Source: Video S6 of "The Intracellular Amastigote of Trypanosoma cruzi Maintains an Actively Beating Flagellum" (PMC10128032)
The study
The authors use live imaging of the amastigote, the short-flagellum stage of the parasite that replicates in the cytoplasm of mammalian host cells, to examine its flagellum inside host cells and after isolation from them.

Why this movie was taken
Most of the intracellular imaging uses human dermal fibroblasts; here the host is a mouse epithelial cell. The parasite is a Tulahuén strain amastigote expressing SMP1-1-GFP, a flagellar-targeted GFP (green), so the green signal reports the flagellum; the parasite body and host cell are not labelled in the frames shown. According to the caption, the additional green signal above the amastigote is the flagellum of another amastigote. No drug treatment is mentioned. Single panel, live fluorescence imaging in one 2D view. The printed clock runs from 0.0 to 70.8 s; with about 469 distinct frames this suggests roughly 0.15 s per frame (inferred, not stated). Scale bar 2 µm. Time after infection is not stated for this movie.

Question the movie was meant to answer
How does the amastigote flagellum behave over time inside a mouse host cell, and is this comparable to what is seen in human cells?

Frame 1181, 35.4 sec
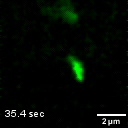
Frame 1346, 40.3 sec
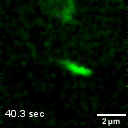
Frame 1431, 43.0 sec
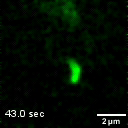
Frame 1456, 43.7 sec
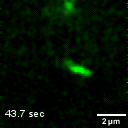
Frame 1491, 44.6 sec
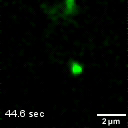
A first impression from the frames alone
Postures recur in one handed order, suggesting a circling tip rather than a planar wag. Seen: the flagellum repeatedly goes sideways, compact spot, outward, then sideways again (for example 37-38, 38.9-40.1, 48.2-49.9, 56.3-57.2 and 60.4-61.9 s). The earlier frame-by-frame count found this order about 60 times against 7 for the reverse, most strongly after about 31 s. A strictly planar to-and-fro stroke should leave focus equally on both passes. Inference: the tip travels round a loop in one sense, as if dynein activity moved around the axoneme. That would be notable for a 9+2 flagellum, which is often described as beating nearly in a plane. Some strokes (41-43.7 s) pass directly between postures with no spot, so the loop is not obligatory. Rhythmic body rolling or an asymmetric planar stroke tilted to the view could mimic it.

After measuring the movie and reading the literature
Parasite's short flagellum circles mostly one way
In one movie of Trypanosoma cruzi amastigotes inside a mouse cell, the tip of a stubby flagellum goes round a loop mostly in one direction instead of wagging along one line, and a neighbour's flagellum does the same, but two slower movies of other strains show no clear direction.

What cannot be settled first: a 3D tip path and a marker for body roll are needed to prove a circling beat, and one 2D plane gives neither. In two other strains the bias was not found.

The amastigote of T. cruzi carries a stub of flagellum about 2 um long in view. In this movie it shows three postures: lying sideways, lying outward, and shrinking to a bright dot. Measured in 591 frames 0.12 s apart, the order sideways, dot, outward, sideways came 71 times and the reverse 11 times; at 31-61 s, 35 against 3. This is about 20 net loops of one flagellum. It holds for each step, for 20 threshold choices and at half the frame rate. Without posture classes the tip makes about 25 net counter-clockwise turns on screen, 4 to 5 standard errors from none, although the intensity centroid shows no circulation. The bias is present from the start, vanishes at about 20-30 s and is weak at 40-50 s, when plain to-and-fro strokes are common.

At the same angle the flagellum looks shorter on one pass than on the other, and the dot is only one flagellum-width across and apparently brighter. The natural reading, an inference, is that the flagellum then points along the line of sight. Three such directions do not share a plane, so a flat swing of a straight rod is unlikely; a curled stroke in a tilted plane remains possible. The body outline stays within a pixel, against rocking but not against rolling. No measurement bears on dynein. Base twist would serve: in Leishmania the beat plane oscillates, most in short flagella.

The neighbouring flagellum, whose movement is uncorrelated with the first, circulates in the same screen sense at 40-71 s (z -3.1 to -3.6), but not clearly at 0-30 s when out of focus. S3 and S4 show none (|z| at most 1.6). That is weak evidence of absence: blurring this movie to 0.24 s cuts its own z from -4.0 to -2.9, and to -2.0 for 31-61 s. S5 hardly sweeps and S1 is too slow.

The authors already report 'clear indications of three-dimensional, rotational movement', unmeasured, and none of their four figures, main and supplementary, plots the sense of a loop. What is left as new is the preferred sense and its interruptions, in one flagellum with one supporting neighbour. One-way tip loops are known in Tetrahymena cilia. It is a modest extension. The next step is to re-plot the authors' existing 30 ms tip tracks (24 in each of three replicates) as loops and count their sense.

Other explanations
1. Planar but non-reciprocal stroke seen obliquely (curled on one pass, straight on the other): about 18%. It can give a one-sense projected loop. Against: spot one flagellum-width across, which excludes a curl in the image plane but not one in a steeply tilted plane. Needs 3D data.
2. Body rocking or rolling: about 14%. Against rocking: the faint body rim stays within about 1 px (0.07 um) across postures. Roll about the long axis would hardly move the rim and is untested; the apparent base shifts 3-5 px with posture, though segmentation of the spot biases this.
3. Chance, thresholds, aliasing, repeated frames or display scaling: about 3%. Against: checks. Frame-by-frame rescaling cannot create a time order.

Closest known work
Nearest: PMC10128032 (opened; source). Same organism and movie; states three-dimensional rotational movement. Left as new: the preferred sense, its size (71:11, about 20 net loops) and its interruption by plain strokes and rest, in one flagellum, with the same screen sense in one neighbour.
PMC10470501 (opened; commentary): repeats 'a rotational movement'; no data on direction.
PMC12517402 (passages read): Tetrahymena 9+2 ciliary tip runs counter-clockwise round a semicircle, arc out and straight return. Similar D-shaped loop; different organism, true 3D method.
PMC6737910 (passages read): Leishmania promastigote flagellum near-planar per frame but its plane oscillates over a beat, especially when short, implying base twist; different stage and genus.
PMC8048621, PMC7617974, PMC8075587 (search abstracts only): non-planar or helical beats of 9+2 flagella are known.

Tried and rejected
Repeated or spliced frames (none); threshold dependence, 20 pairs, and half-rate sampling; centroid circulation (none); image components (weaker); body displacement by rim position (none); coupling between the two flagella (max |r| 0.19). Slow sampling as the reason S3 and S4 look unbiased: partly upheld, since blurring the main movie to 0.24 s weakens but does not abolish its bias. Not possible here: 3D tip path, roll, absolute spot brightness (frames saturated). Movie S2 could not be shown under the folder name tried.

